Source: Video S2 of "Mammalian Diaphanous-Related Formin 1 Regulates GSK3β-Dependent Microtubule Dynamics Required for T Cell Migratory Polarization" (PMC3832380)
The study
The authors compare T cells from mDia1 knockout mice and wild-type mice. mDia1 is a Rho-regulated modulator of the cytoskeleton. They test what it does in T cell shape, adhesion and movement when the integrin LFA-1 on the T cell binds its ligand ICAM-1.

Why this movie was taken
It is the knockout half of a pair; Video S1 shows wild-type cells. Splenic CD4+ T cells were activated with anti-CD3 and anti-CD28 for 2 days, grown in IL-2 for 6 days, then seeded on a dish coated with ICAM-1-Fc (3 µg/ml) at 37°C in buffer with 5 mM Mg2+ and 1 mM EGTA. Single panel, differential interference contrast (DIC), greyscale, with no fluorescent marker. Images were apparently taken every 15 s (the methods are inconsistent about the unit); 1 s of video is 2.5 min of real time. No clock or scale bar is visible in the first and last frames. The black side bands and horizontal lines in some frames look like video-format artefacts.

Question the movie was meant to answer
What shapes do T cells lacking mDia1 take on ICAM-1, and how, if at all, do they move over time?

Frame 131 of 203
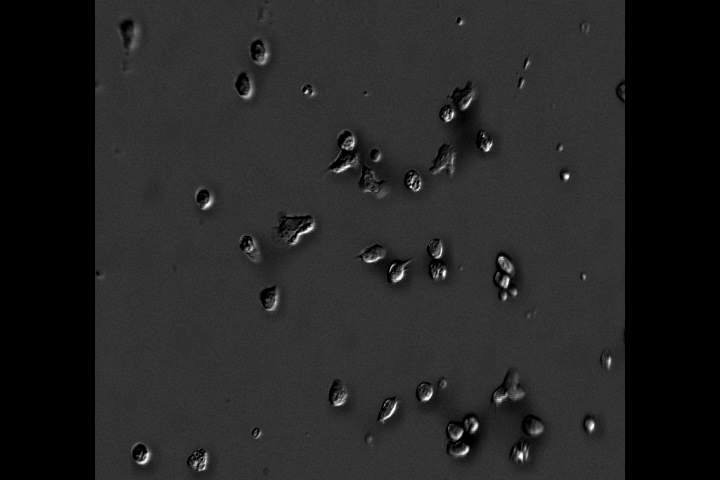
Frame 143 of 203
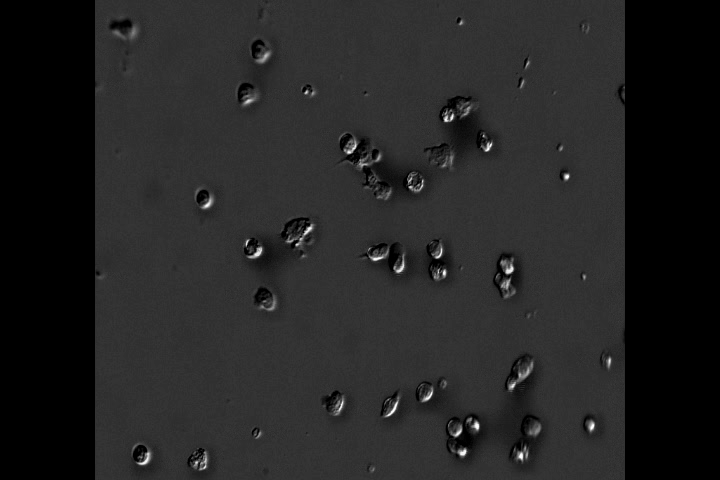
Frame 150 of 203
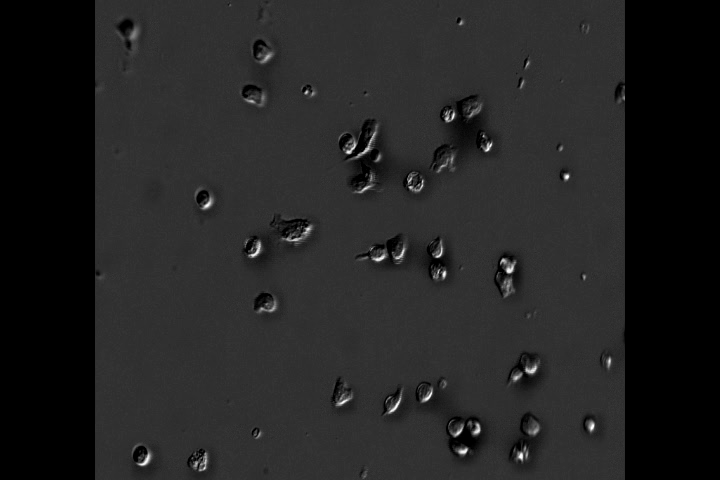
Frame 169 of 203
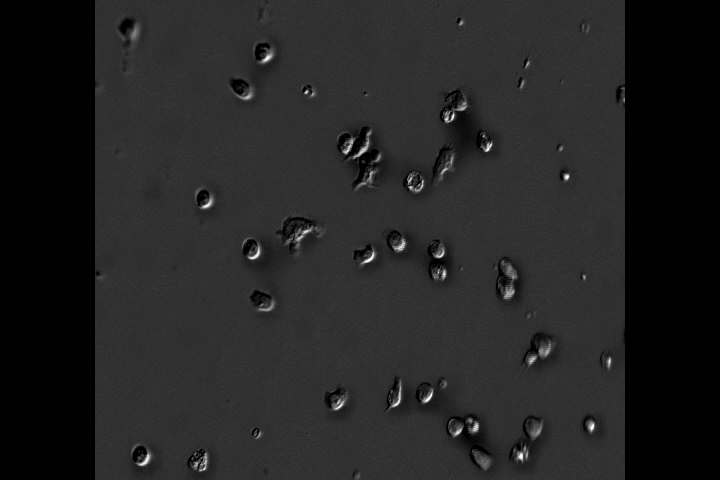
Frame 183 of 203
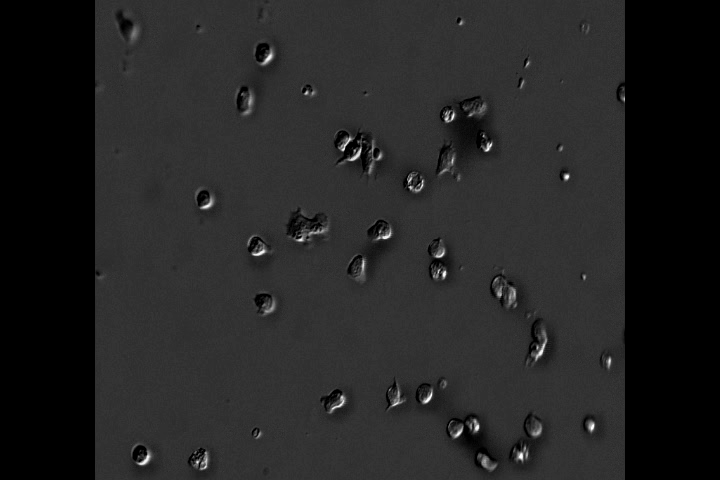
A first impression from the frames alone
Protrusion may travel around the cell edge in one direction instead of switching at random. Seen: thin flaps lie on the lower side near frames 139-145, on the upper-left side near 150-156, as a single tall projection on the upper side at 162, and on the right and lower sides by 168-174, while the body barely shifts. The order is consistent with one turn around the perimeter in about 2.5-3 min (at roughly 5-6 s per frame). The notes treat these as unrelated replacements. Inference: a travelling actin wave or a wandering Rac-rich zone would give abundant protrusion with almost no travel, which is a different fault from simply having too little polarity. Circulating actin waves are known in other spread cells. Only about one turn is visible, and frames 168-174 show two flaps at once, so this is tentative.

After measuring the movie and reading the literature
Cell edge flaps jump around, not rotate
In one nearly stationary T cell lacking mDia1, successive thin flaps jump across the cell or spread along its edge in both directions, with no sign of a single one-way turn around the cell.

The proposal was that a spread mDia1-knockout T cell protrudes in a band that circles its edge once, giving vigorous protrusion without travel. The tests that would settle it, an actin or Rac marker, faster imaging and many cells of both genotypes, cannot be run on this movie. What follows is one cell and about 12 real images.

The cell does extend thin flaps at nearly all the listed positions and barely moves: its area varies by 4% and its centre shifts 9 px, against a diameter of 43 px.

Seen at every frame, the order is not one-way. Protrusion at the bottom and lower right ends near frame 145, and a flap appears at the upper left, nearly opposite. The edge between them retracted over frames 139-146 and was almost still at the moment of the jump, so no outward wave crossed it. The new flap spreads both ways, to the lower left and over the top. Then the bottom and right sides push out together while the upper-right edge stays still. Of five steps between outward episodes, two are clockwise and three counter-clockwise; two are jumps of ambiguous sign.

A handedness test finds no significant rotation in the window (p=0.21-0.27; 0.18-0.65 in all 12 threshold and phase variants). It detects clean turns, but only 68% with 30 degrees of jitter and 17% with 60. Some results go the other way. The statistic leans clockwise in every variant, and over frames 88-200 it reaches p=0.007-0.058, although that stretch includes contact with a neighbour and a lobe sliding as the cell elongates. A counter-clockwise sweep at frames 127-146 loses significance once window choice is corrected for (p=0.30).

One-way rotation is therefore not supported, and the impression probably came from a few spaced stills. The best reading for this cell is ordinary: unstable protrusions that start at changing sites and sometimes spread sideways. Randomness itself is not shown. Neither a second knockout cell nor a poorly segmented wild-type cell shows rotation, so nothing here links the pattern to mDia1.

The source paper already describes multiple unstable pseudopods, and its Fig 1A shows lobes pointing different ways. Figs 4, 5, 6 and S3 add no edge time course for knockout cells. Formin-deficient amoebae behave similarly, and sideways edge waves are known in microglia. Mechanism is untested.

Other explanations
1. One-way wave or wandering active zone making a full turn in 139-174: about 5%. For: coarse stills look clockwise; S leans cw throughout. Against: no continuous band, edge not advancing at the two places a cw turn would have to cross (lower-left, upper-right), p=0.21-0.27.
2. Weak clockwise bias over many minutes, without a regular turn: about 10%. For: 88-200, p=0.007-0.058. Against: 100-185 p=0.195; depends on the start (neighbour contact) and on one lobe sliding as the cell elongates.
3. Short lateral waves, about half a turn or less, overlapping with the best explanation: about 20% as a distinct mechanism. For: ccw drift at frames 127-146, S=+20.8, p=0.028 uncorrected. Against: the window was chosen after viewing; over all 33 windows of that length in 100-185 the strongest has scan-corrected p=0.30, and p rises to 0.126 with longer blocks.
4. Regular see-saw between opposite sides: about 5%. For: edge-velocity correlation +0.2 to +0.27 at 150-180 deg after 45-75 s. Against: protrusion-only antipodal test p=0.21-0.61, 12 of 12 variants per window not significant.
5. Drift, focus, DIC shading or frame blending producing the flaps: about 2%; each flap spans more than one real image. The apparent single direction probably comes from a few spaced stills.
(Rivals 2 and 3 can coexist with the best explanation.)

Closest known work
Nearest: PMC3832380 (source; passages and Figs 1, 4, 5, 6, S3 opened). Same cells, multiple unstable pseudopods. Left over: only the frame-by-frame order in one cell, which is descriptive.
PMC7725310 (passages opened): stochastic pseudopod starts inhibited by an existing pseudopod; forAEH-null Dictyostelium extends many pseudopods in different directions. Differs in organism, triple deletion, time scale.
PMC6705860 (passages opened): peripheral ruffle waves in microglia, likened to lateral membrane waves (Dobereiner 2006, cited there, not opened). Sideways edge travel is known; differs in cell type.
PMC11486666 (passages opened): mDia1-knockout T cells on ICAM-1 without EGTA and extra Mg show no significant motility defect; no edge dynamics in passages read.
PMC5762918, PMC10553818: abstracts in search only, not opened (cortical waves; competing fronts).

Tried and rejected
Two segmentations merged the cell with its neighbour; replaced. Frame 127-146 ccw sweep: p=0.028 alone, 0.30 after scanning windows. Scan of 36-frame windows: strongest S=-13.4, p=0.62; 16 of 25 cw, 9 ccw. Whole record cw bias p=0.007-0.058: not adopted because the ends include neighbour contact and elongation, but it counts against me. See-saw: not significant. Second knockout cell and one wild-type cell: no bias, wild-type mask poor. Literature searches: checks. Not done: manual tracing, many-cell comparison, physical scale.

